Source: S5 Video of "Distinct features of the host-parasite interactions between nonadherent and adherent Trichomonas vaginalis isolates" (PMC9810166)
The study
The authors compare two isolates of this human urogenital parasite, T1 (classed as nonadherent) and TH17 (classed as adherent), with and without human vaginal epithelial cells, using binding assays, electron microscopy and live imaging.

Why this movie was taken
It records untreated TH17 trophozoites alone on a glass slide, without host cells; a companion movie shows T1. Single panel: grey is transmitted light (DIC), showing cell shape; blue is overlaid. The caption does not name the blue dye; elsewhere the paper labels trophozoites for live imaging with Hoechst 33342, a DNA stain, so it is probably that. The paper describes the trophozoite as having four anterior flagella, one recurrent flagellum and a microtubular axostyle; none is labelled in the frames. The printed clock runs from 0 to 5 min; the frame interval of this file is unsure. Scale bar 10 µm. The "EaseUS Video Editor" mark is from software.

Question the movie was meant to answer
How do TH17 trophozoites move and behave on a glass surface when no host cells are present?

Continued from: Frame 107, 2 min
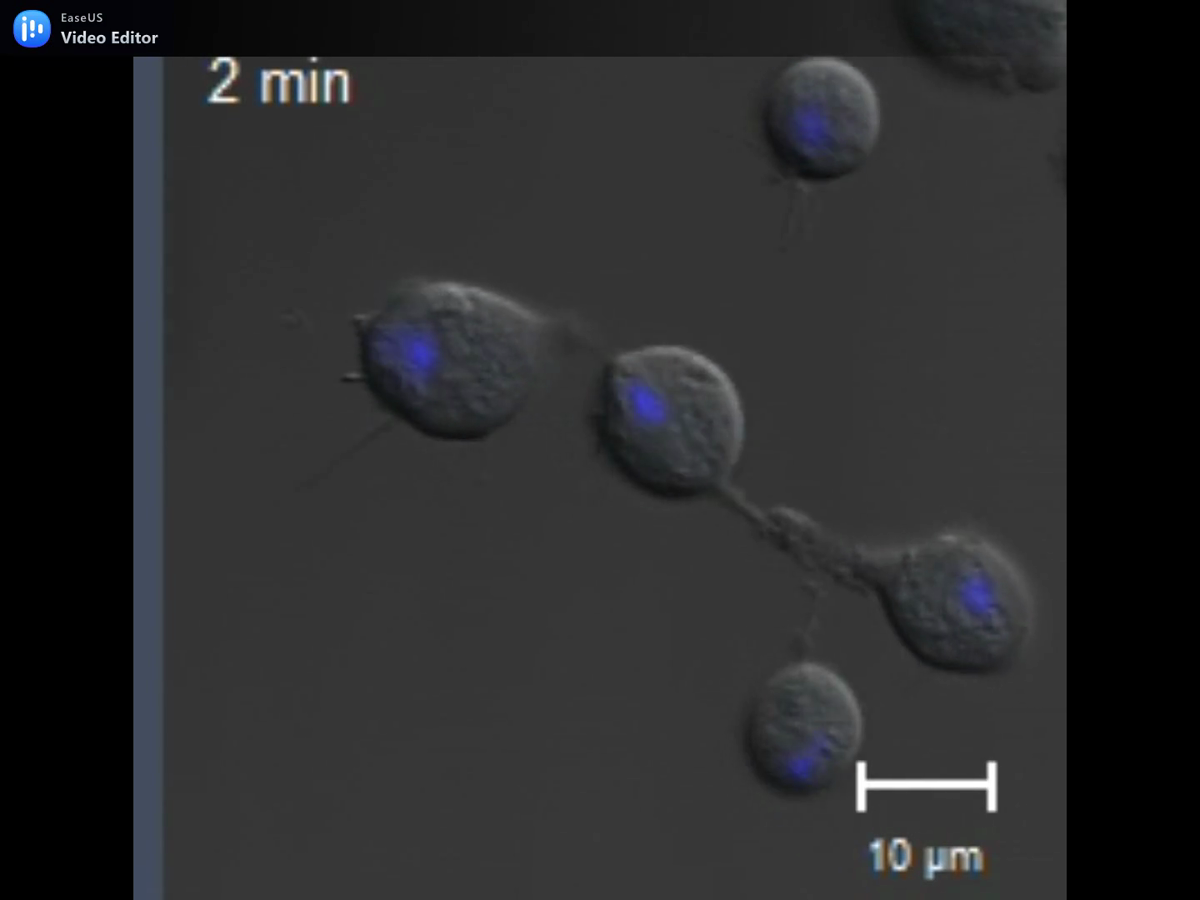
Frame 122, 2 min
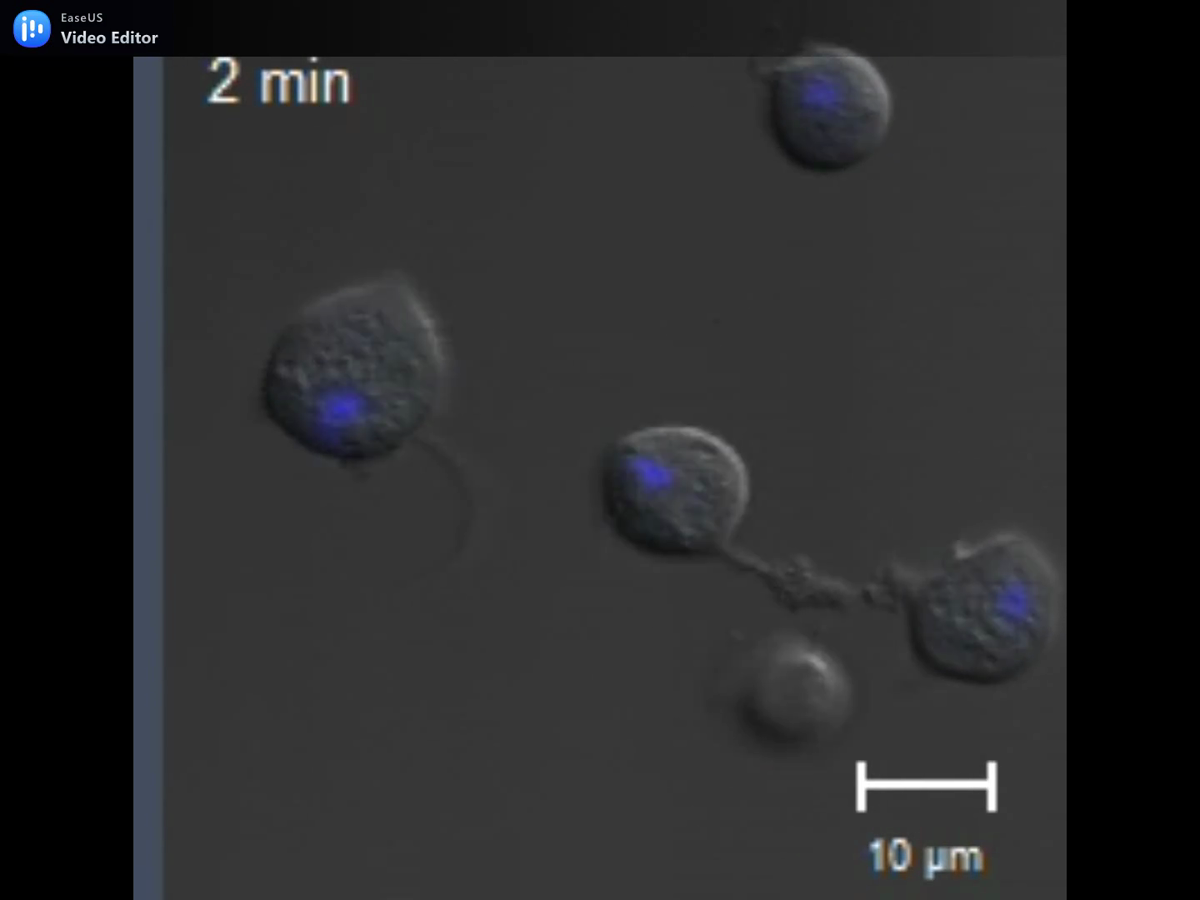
The fourth TH17 cell has come off the chain: the largest cell's tail to the tethered cell thins and is no longer visible by mid-interval. The largest cell advances about 7 µm in all, turning its nucleus and a curved flagellum about 12 µm long to a new side, and rounds up except for a short rear spike, probably a retraction remnant.

The beaded link behaves elastically. The tethered cell is first drawn into a lemon shape, then moves ahead, stretching the link to about 16 µm as its partner's conical rear rounds off. It then jerks back about 7 µm toward the partner and lifts out of focus, shortening the link to about 12 µm. Losing the forward tether and grip on the glass would explain this, though flagellar propulsion could contribute. It later settles, nucleus still facing away, with the link near 15 µm and looking more beaded, perhaps from membrane pearling.

The small cell swings out and back about 6 µm, still threaded to the strand for much of that time. The top cell keeps spinning.

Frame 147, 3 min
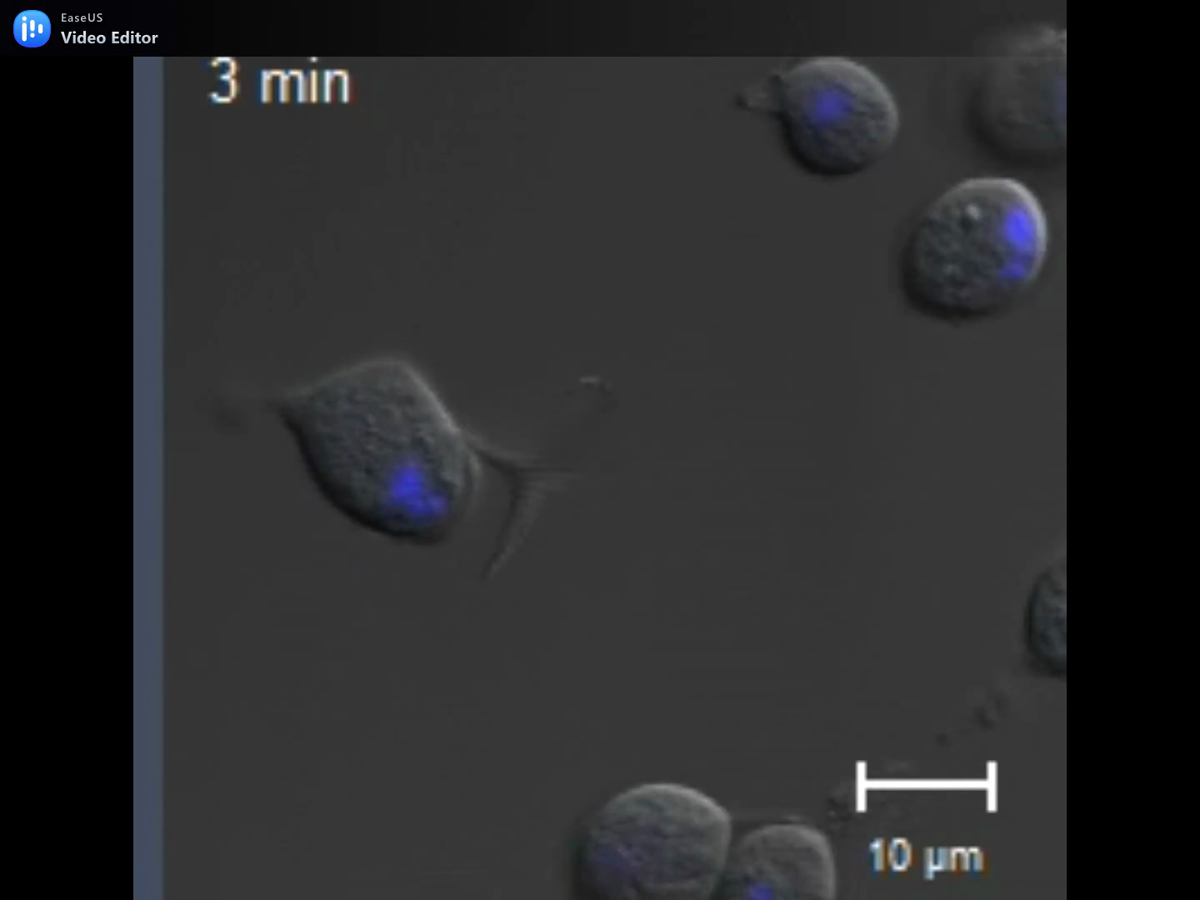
The tethered TH17 cell now powers its own travel. With flagella showing beside its nuclear end and its rear drawn into a cone by the link, it turns away from the largest cell and covers about 30 µm, most of it in the first half, before passing partly out of view. This weakens my earlier idea that the largest cell was towing it. The small cell settles into focus, follows, and ends against it. Their partner creeps about 5 µm the other way, so the link stretches to roughly 25 µm and thins into spaced beads. Pearling of a strained membrane tube would look like this, but whether the beads are still joined is unclear.

The largest cell shifts about 6 µm as it turns from rounded to angular to spindle-shaped, with a new pointed rear, probably where adhesion holds. Several flagella bundle and then splay beside its nucleus, consistent with beating that steers or pulls it.

The top cell keeps spinning. Two cells arrive near it late and quickly, suggesting swimming or drift.

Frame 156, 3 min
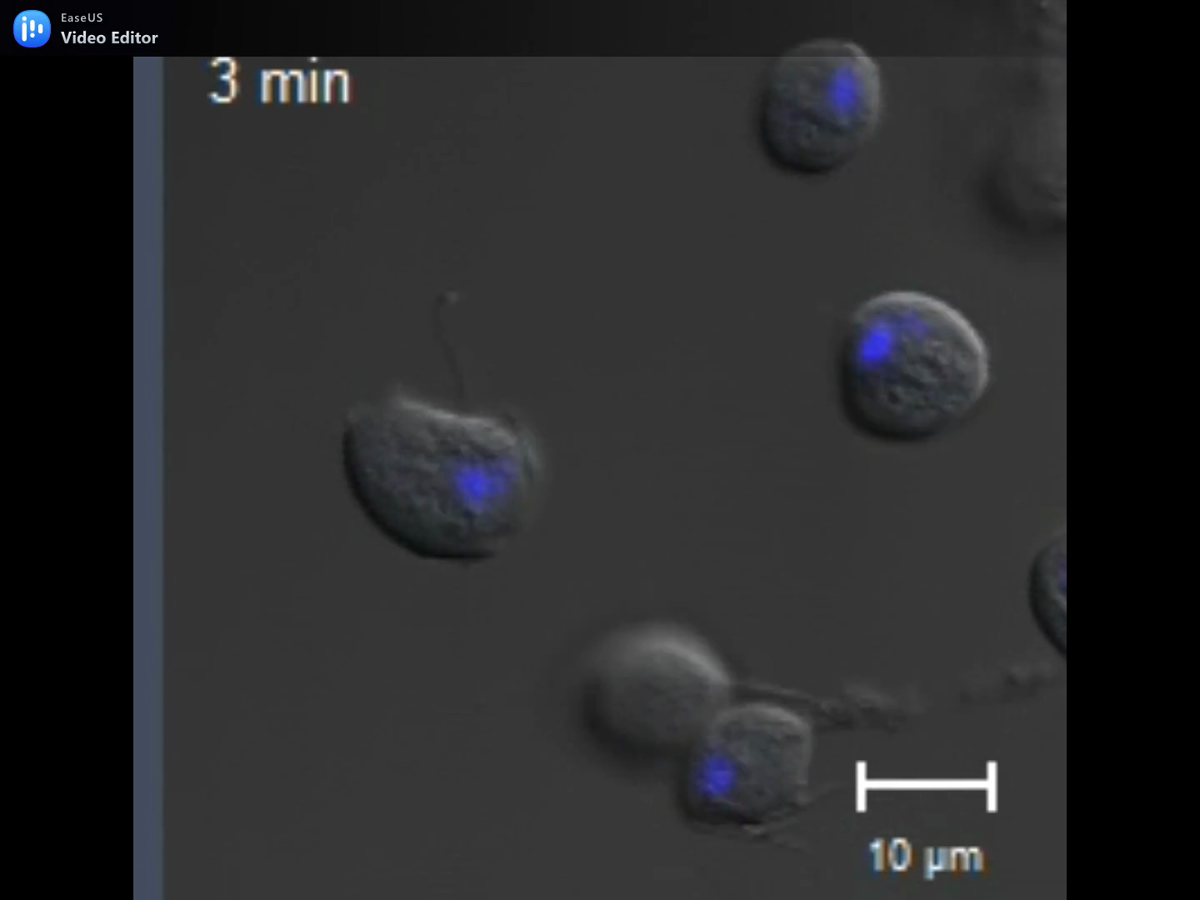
The beaded link still restrains the tethered TH17 cell. This cell comes back into view, tapers with its nuclear end forward, then moves about 13 µm in a quick burst, drawing the strand into a nearly continuous line of roughly 28 µm toward its partner at the field edge. It then falls back about 5 µm and lifts out of focus, as expected if elastic tension overcomes weak grip on glass. This favours the beads still being joined, despite a gap. The small cell trails, tented toward the strand, then ends beside it.

The largest cell loses its pointed rear midway, probably as adhesion releases, and advances about 5 µm. One side becomes concave, suggesting cortical remodelling, while its flagella change direction.

A newcomer travels about 10 µm fairly steadily while its nucleus repeatedly switches sides, so it probably rolls or spins, loosely held. The top cell keeps spinning in place, and the tethered cell moves the opposite way, arguing against simple drift. The newcomer's two-part nuclear signal alone does not show division.

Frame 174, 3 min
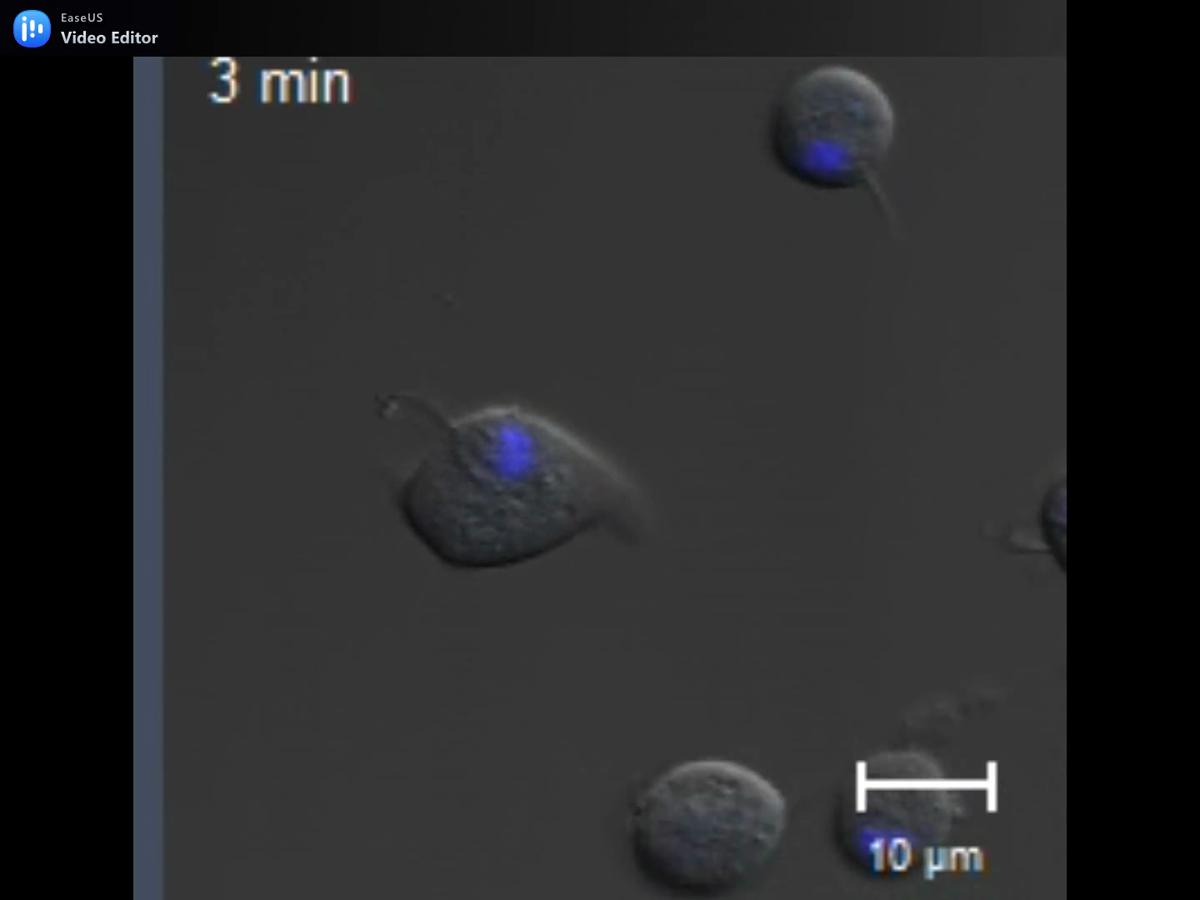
The linked TH17 group is swept aside while the largest cell reshapes without travelling far. The tethered cell settles into focus with its nuclear end pointing away from its straight stem, then moves about 14 µm in a rapid burst. Both it and the small cell leave view, and two cells later return, probably the same pair. The beaded strand now meets the small cell, but no stem shows on the probable tethered cell, so that connection may have broken or be hidden. Flagellar thrust, strand tension or local flow could explain this movement.

Their partner is only a sliver at the field edge, yet flagella now reach inward from it, so it has probably turned its front end back toward the group.

The largest cell fills in its concave side, then gradually draws out a blurred, tapered extension, while its nucleus shifts about 4 µm away from it. Actin remodelling probably drives this; the extension could be a protrusion or a trailing edge. Its flagella repeatedly swing to opposite sides.

The newcomer leaves quickly. The top cell shifts only about 2 µm as its flagella switch sides, so it still turns nearly in place.

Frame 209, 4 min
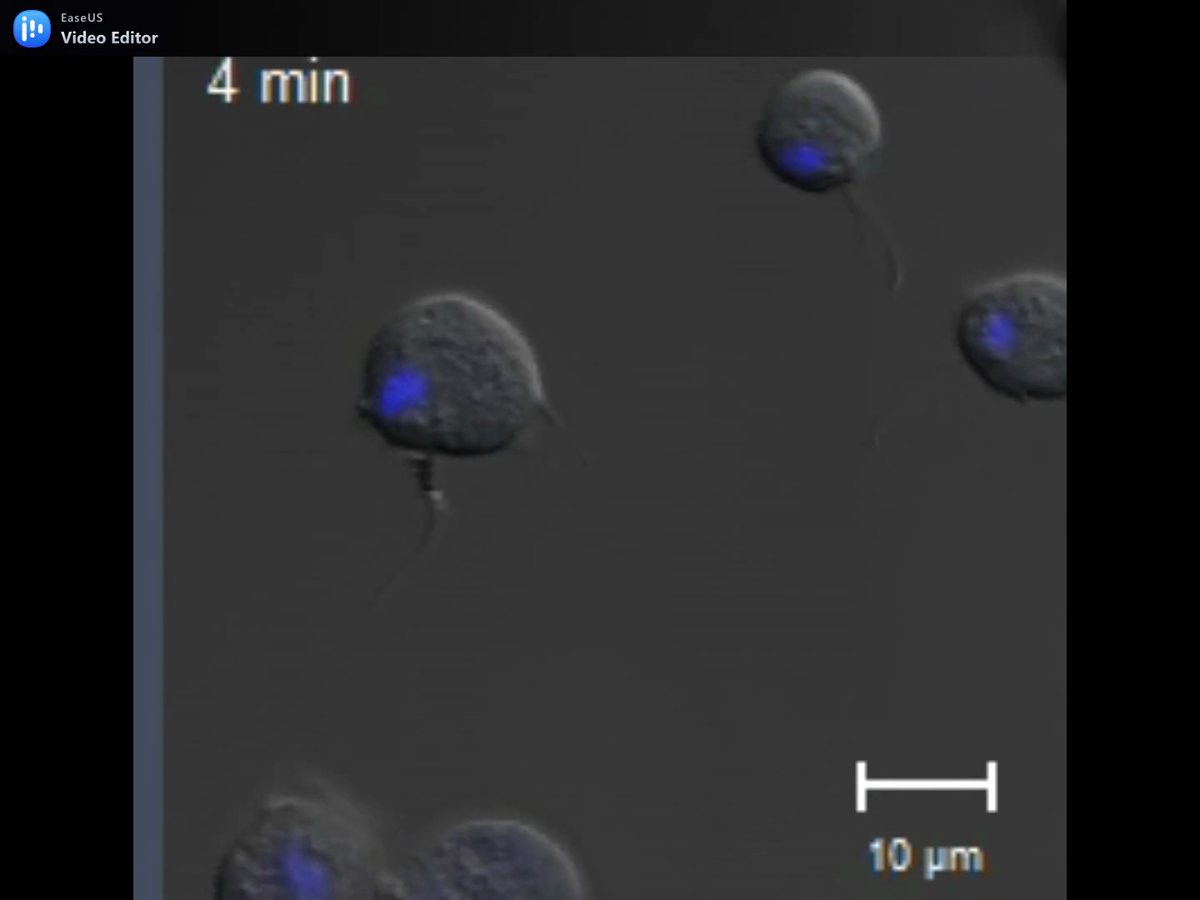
The largest TH17 cell pulls in its tapered extension and steers onto a new path. The extension collapses to a wisp early in the interval, and the cell then advances some 9 µm away from it and becomes oval, identifying it as a trailing edge, probably freed from the glass and drawn in by cortical contraction. The nuclear end then swings through roughly 90° or more with its flagella, while a short rear spike returns, perhaps a new retraction fibre. The flagella's stepped outline probably records fast beating during line-by-line scanning, so they may supply thrust and steering.

A stem reappears on the probable tethered cell, so its link was more likely hidden than broken. With the small cell it sweeps up almost against the largest cell's trailing edge, just before that edge collapses, then falls back, tapering toward the strand. A brush may have helped free the edge, but one coincidence cannot show it. Both cells lift out of focus and leave view. Two touching cells rise into focus later on the opposite side; one is larger and stained throughout, so they are probably a different pair.

The linked cells' partner, which had stayed at the field edge, glides about 15 µm steadily back into view, nucleus leading. The top cell still spins in place, arguing against whole-field drift.

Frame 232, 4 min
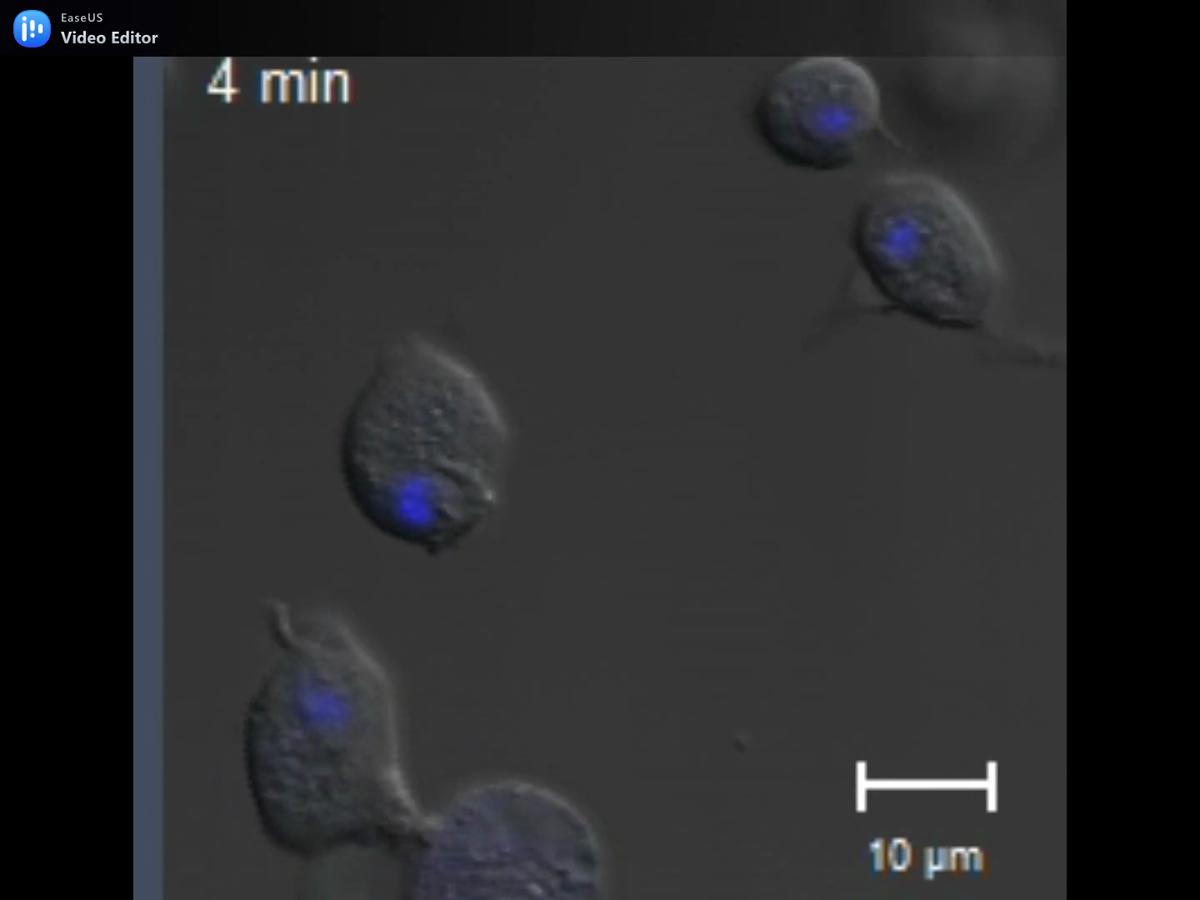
The largest TH17 cell has settled from turning into directed creeping. It advances about 8 µm nucleus first at a fairly steady pace, near 0.3 µm/s, loses its old flank spike and lengthens from roughly 12 to 15 µm, with its rear narrowing. Its flagella stretch ahead, then swing to one side, and drop from view only in single images, so adhesion with actin turnover and flagellar pull could both be moving it.

The touching pair is physically joined. The cell with the compact nucleus creeps about 12 µm toward the largest cell behind a thin, clear front edge that looks like a lamellipodium, the most amoeboid advance so far. Its trailing corner is drawn into a narrow neck still attached to its neighbour. That neighbour first moves the same way, then slips back about 3 µm, so the connection is stretched rather than towing reliably. Its diffuse dye could reflect an out-of-focus nucleus or damage.

The returning partner travels about 10 µm toward the top cell, flagella splaying near its front. The strand trailing from its tapered rear is probably the same beaded link, although the tethered and small cells are out of view. The top cell still spins nearly in place.

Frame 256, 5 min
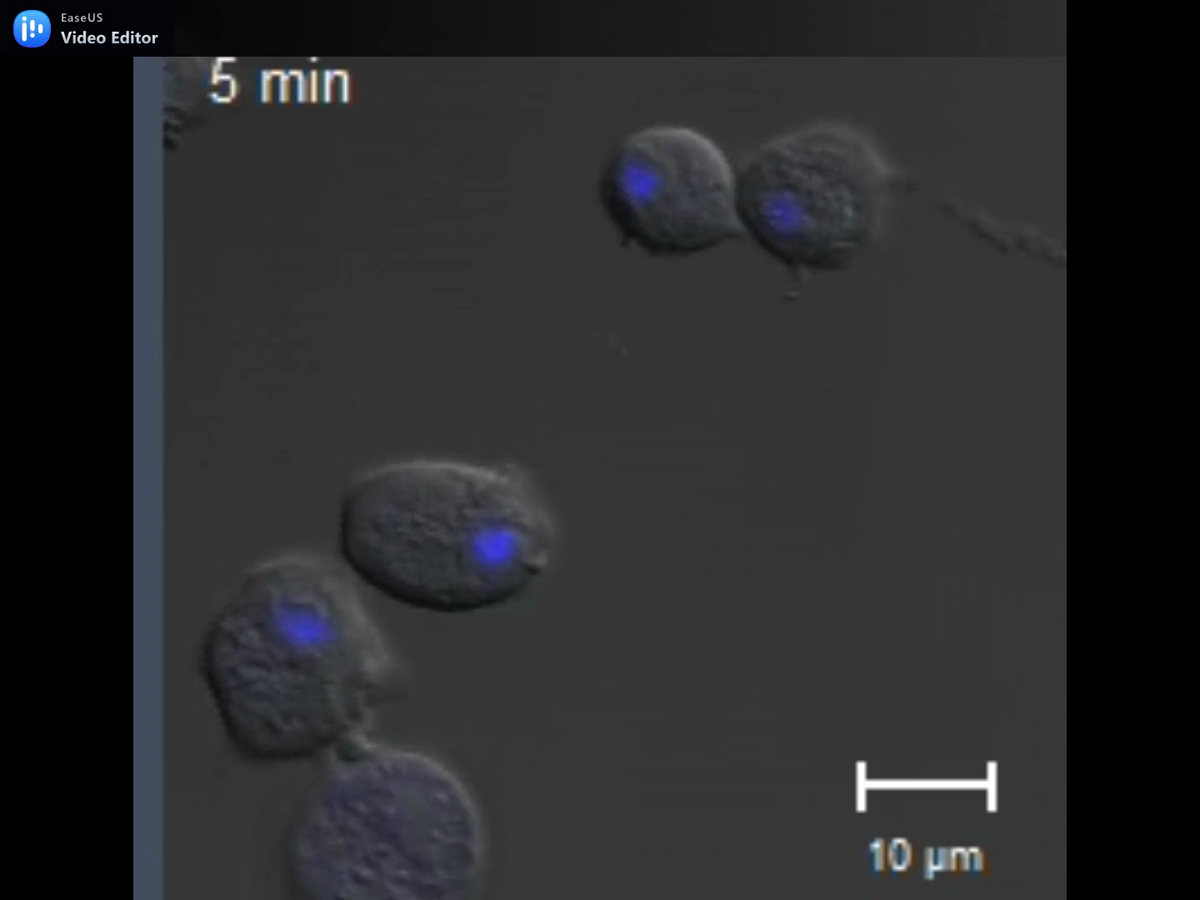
The top TH17 cell stops spinning in place and starts travelling once the returning partner reaches it. They meet early; the top cell then keeps its nucleus mostly on the far side and covers about 13 µm, fastest at the end, while the partner follows by about 9 µm in all. The top cell's corner is tented toward the partner, suggesting they adhere. Flagellar thrust with a now-steady heading, or a push from the advancing partner, could explain this. From the meeting on, the partner flattens: its rear spreads into a thin, clear, angular sheet, probably actin-driven and amoeboid in character. Its beaded strand still reaches the field edge, looking granular and gapped.

The largest cell turns its nuclear end by about 90°, rounding up as its pointed rear disappears, then elongating along the new heading after a net shift near 7 µm. Rear release followed by cortical reshaping fits this.

The creeping cell advances about 6 µm and shortens. Its neighbour briefly slips back, then follows on the neck, now apparently towed. That neighbour stays round and diffusely stained despite a sharp outline, favouring damage over an out-of-focus nucleus.

